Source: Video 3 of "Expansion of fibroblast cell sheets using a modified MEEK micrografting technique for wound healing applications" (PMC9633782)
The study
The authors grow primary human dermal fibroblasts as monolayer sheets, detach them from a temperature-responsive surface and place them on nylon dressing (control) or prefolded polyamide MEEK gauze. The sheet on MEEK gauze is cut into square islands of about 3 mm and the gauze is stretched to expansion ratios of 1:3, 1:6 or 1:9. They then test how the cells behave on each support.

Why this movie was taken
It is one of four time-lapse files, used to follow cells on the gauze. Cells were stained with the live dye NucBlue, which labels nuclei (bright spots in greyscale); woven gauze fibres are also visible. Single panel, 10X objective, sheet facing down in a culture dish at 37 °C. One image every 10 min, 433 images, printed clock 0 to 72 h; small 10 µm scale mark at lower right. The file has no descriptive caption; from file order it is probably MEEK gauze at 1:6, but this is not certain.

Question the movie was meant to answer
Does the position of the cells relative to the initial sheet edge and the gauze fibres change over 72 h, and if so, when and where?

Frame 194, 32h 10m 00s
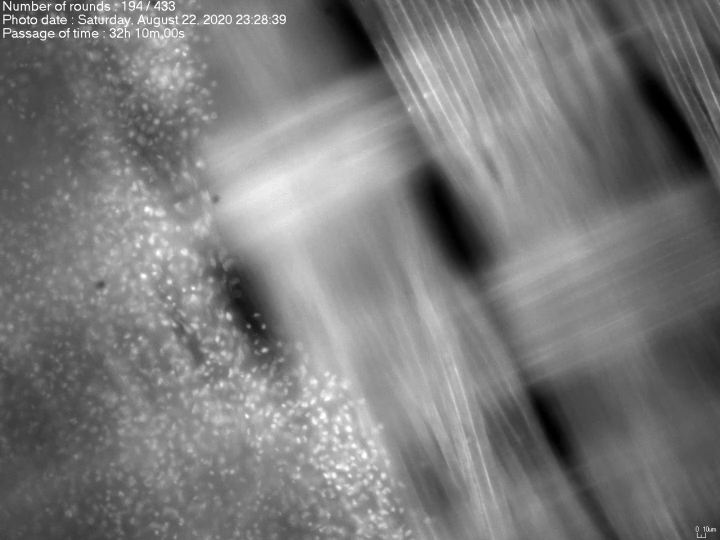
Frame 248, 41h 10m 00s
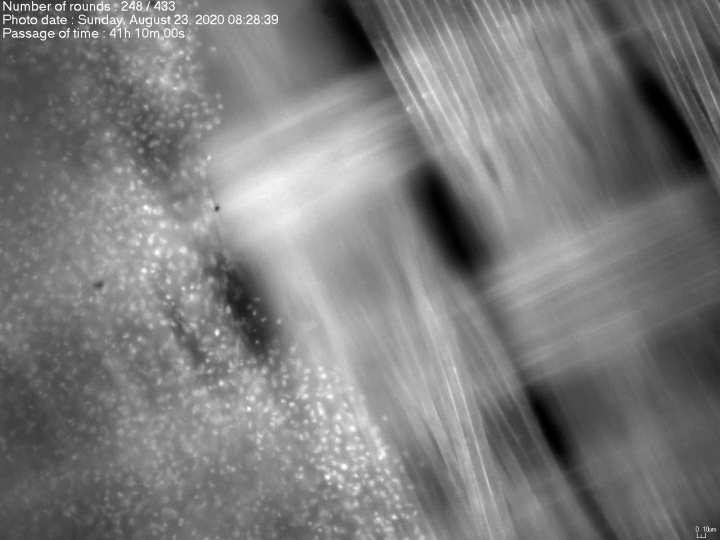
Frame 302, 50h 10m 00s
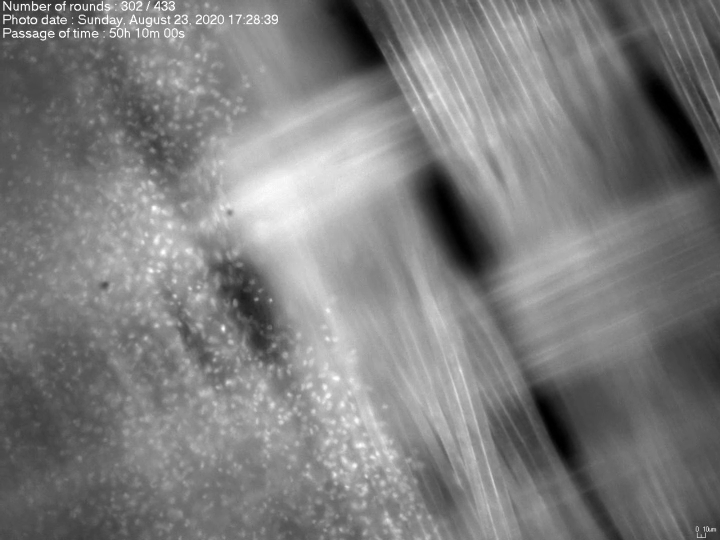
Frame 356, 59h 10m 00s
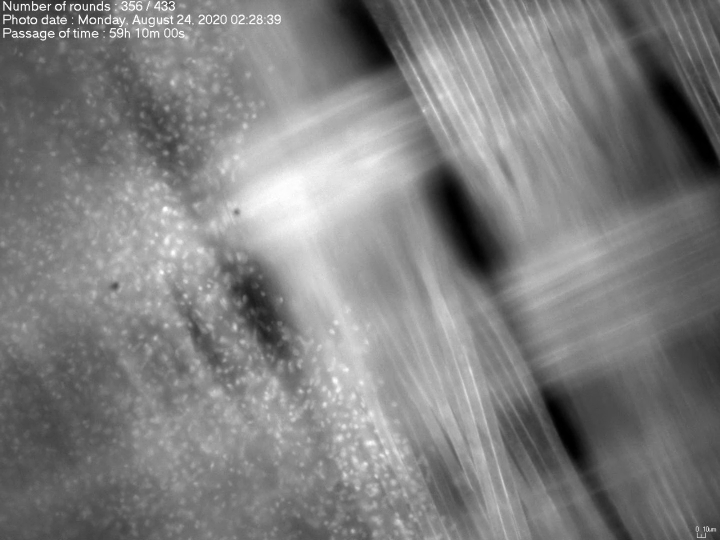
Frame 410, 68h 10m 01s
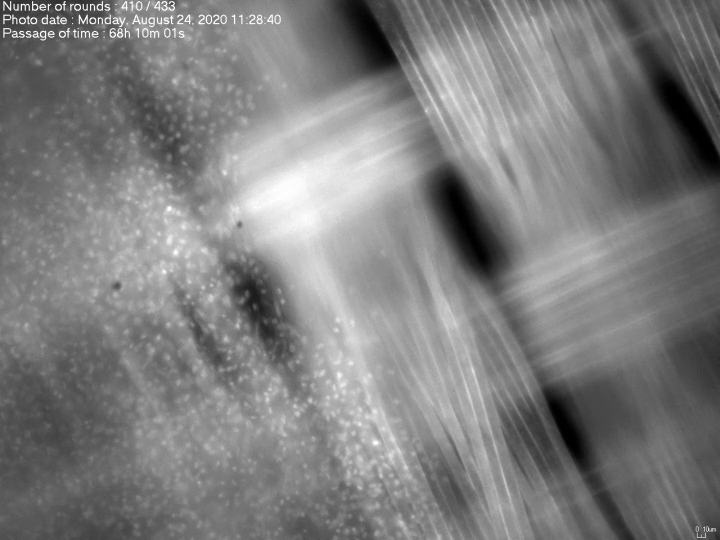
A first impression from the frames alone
Dispersing cells may come from the hidden dish-facing side of the sheet, not from the sharply seen front. Seen in frames, with the earlier tracking: blurred nuclei travel far beyond the border while the sharp bulge front almost stops. They are already blurred when first seen at the margin, at the foot of the bulge. Inference: the film may show two processes: a nearly jammed layer at the focal plane and a separate outgrowth from the sheet's other face, which touches the dish first. Their shared heading would then reflect crowding pressure or low density outside. Border position alone would badly underestimate outgrowth, and transfer to a facing surface, as intended in a wound bed, would be the main event.

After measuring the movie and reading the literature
Escaping fibroblasts come mostly from the visible edge
Dim nuclei do appear outside the edge of a fibroblast sheet on gauze after about 30 hours, but in one film most of the net gain (46 of 51 nuclei) is matched by nuclei tracked across the visible edge, so the film does not support a separate hidden outgrowth as the main source, although a smaller one is not excluded.

The decisive tests, a z-stack and lift-off of this field, cannot be run on this file. What follows says where nuclei enter the picture, not which face or surface they use.

The first reader saw faint nuclei outside the border, called them blurred from first appearance, and proposed that they come from the sheet's hidden dish-facing side.

The nuclei are real, rising from near zero after about frame 150-180. Part of their apparent travel is not migration: gauze and sheet shift about 17 px together, which I removed.

Blur at first sight is a minority feature. Of 115 track fragments, 34 are more than 0.4 px and 13 more than 0.8 px broader than edge neighbours; the median excess is 0.18 px, small but significant. The 67 first seen outside are no broader (+0.06 px), though clearly dimmer (0.59 of neighbours); the 36 tracked from inside are almost as bright (0.92). Blur grows after exit, while fibre sharpness and dye contrast also change.

Mass balance is the strongest test. Over frames 151-300 the outside count rises by 51. Tracked crossings of the visible edge are 88 out and 42 back, net 46; births minus deaths outside add 9. Space also fills from the nearest band outward, and strips show nuclei stepping out of the rim.

Several results go the other way. Only 41 of 113 outside chains trace back to the sheet; 41 start more than 20 px out, including 16 of 31 at the upper border. Outside chains break more often than edge chains (26 of 49 v 65 of 86 survive 150 frames back), and birth rates outside exceed edge rates in all three regions. Death rates are raised too, which suggests broken links on dim nuclei, but some hidden arrivals balanced by losses remain possible. At least one arrival looks like a landed loose cell. Link swaps in the dense rim could also inflate crossings.

Dish or gauze attachment is undecided: nuclei moved with the gauze, which is uninformative if the dish moved. Videos 2 and 4 contain defocused outsiders, few in number for nylon.

The paper already reports delayed detachment from the periphery, single-cell paths and velocities (Figs 5-7), and cells on dishes after gauze removal (Fig. 4). Fig. 5 identifies the film as 1:9. Visible-edge outgrowth explains most of the net gain in this film; a second, deeper route is untested and its cause unknown.

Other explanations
1. Hidden dish-facing face is the main source: about 10%. For: 36 track births outside in frames 151-300, the dim and sudden arrivals, higher birth rate outside, 16 of 31 upper chains starting more than 20 px out. Against: net births only 9 against net edge crossings of 46 for a rise of 51; first-seen-outside nuclei are not broader (+0.06 px, n = 67); gap-free filling.

2. Mixed, with a real minority (more than a quarter) from another depth: about 20%. For: 34 of 115 broader by more than 0.4 px; excess births outside; out-of-plane outgrowth in Videos 2 and 4. Against: blur does not tell the dish side from the gauze side, and broken links give the same births.

3. Loose cells or debris landing: true for a few, e.g. about (255,65), appearing between frames 286 and 289 with no seen path, then nearly still.

4. Pure imaging artefact: excluded as the whole cause because counts rise in gauze-fixed coordinates; it contributes to dimness and blur.

5. Cells on dish or on gauze: undecided. Outside nuclei kept pace with the gauze during the shift (median 0-1 px relative while it moved 3.3-4.9 px per 20 frames), but this says nothing if the whole dish or stage moved.

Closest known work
Nearest: PMC9633782 (source, opened): same movie; reports delayed edge detachment, single-cell outgrowth, and transfer to a dish after lifting the gauze. It does not ask which face cells leave from. PMC4859842 (passages opened): human skin fibroblast sheets moved on membranes to new dishes with re-adhesion tested; same idea of transfer to a facing surface, no gauze islands and no tracking of edge exit in the passages read. PMC4596823 (not opened; search abstract only): adhesion of multilayered MSC sheets to heart tissue. Left as new: only the count showing that visible edge crossings match most of the gain in this one film; no new biology.

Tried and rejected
A check returned nothing and was rerun in parts. The automatic front of a check was ragged, so a hand-drawn polygon served checks. My first argument, that 41 of 113 traced chains equals linker failure in controls (31-36%), is withdrawn: controls had to reach frame 4, outside chains only the sheet. A check's mass balance and matched look-back replace it; the look-back comparison came out against me. For the 67 fragments first seen outside, width is measured at first sight, not at a true crossing. Drift as a dish/gauze test was not decisive. Nylon pores gave too few nuclei for firm numbers. Searches 33-36 and 39 found no study of face-of-origin in sheet outgrowth.

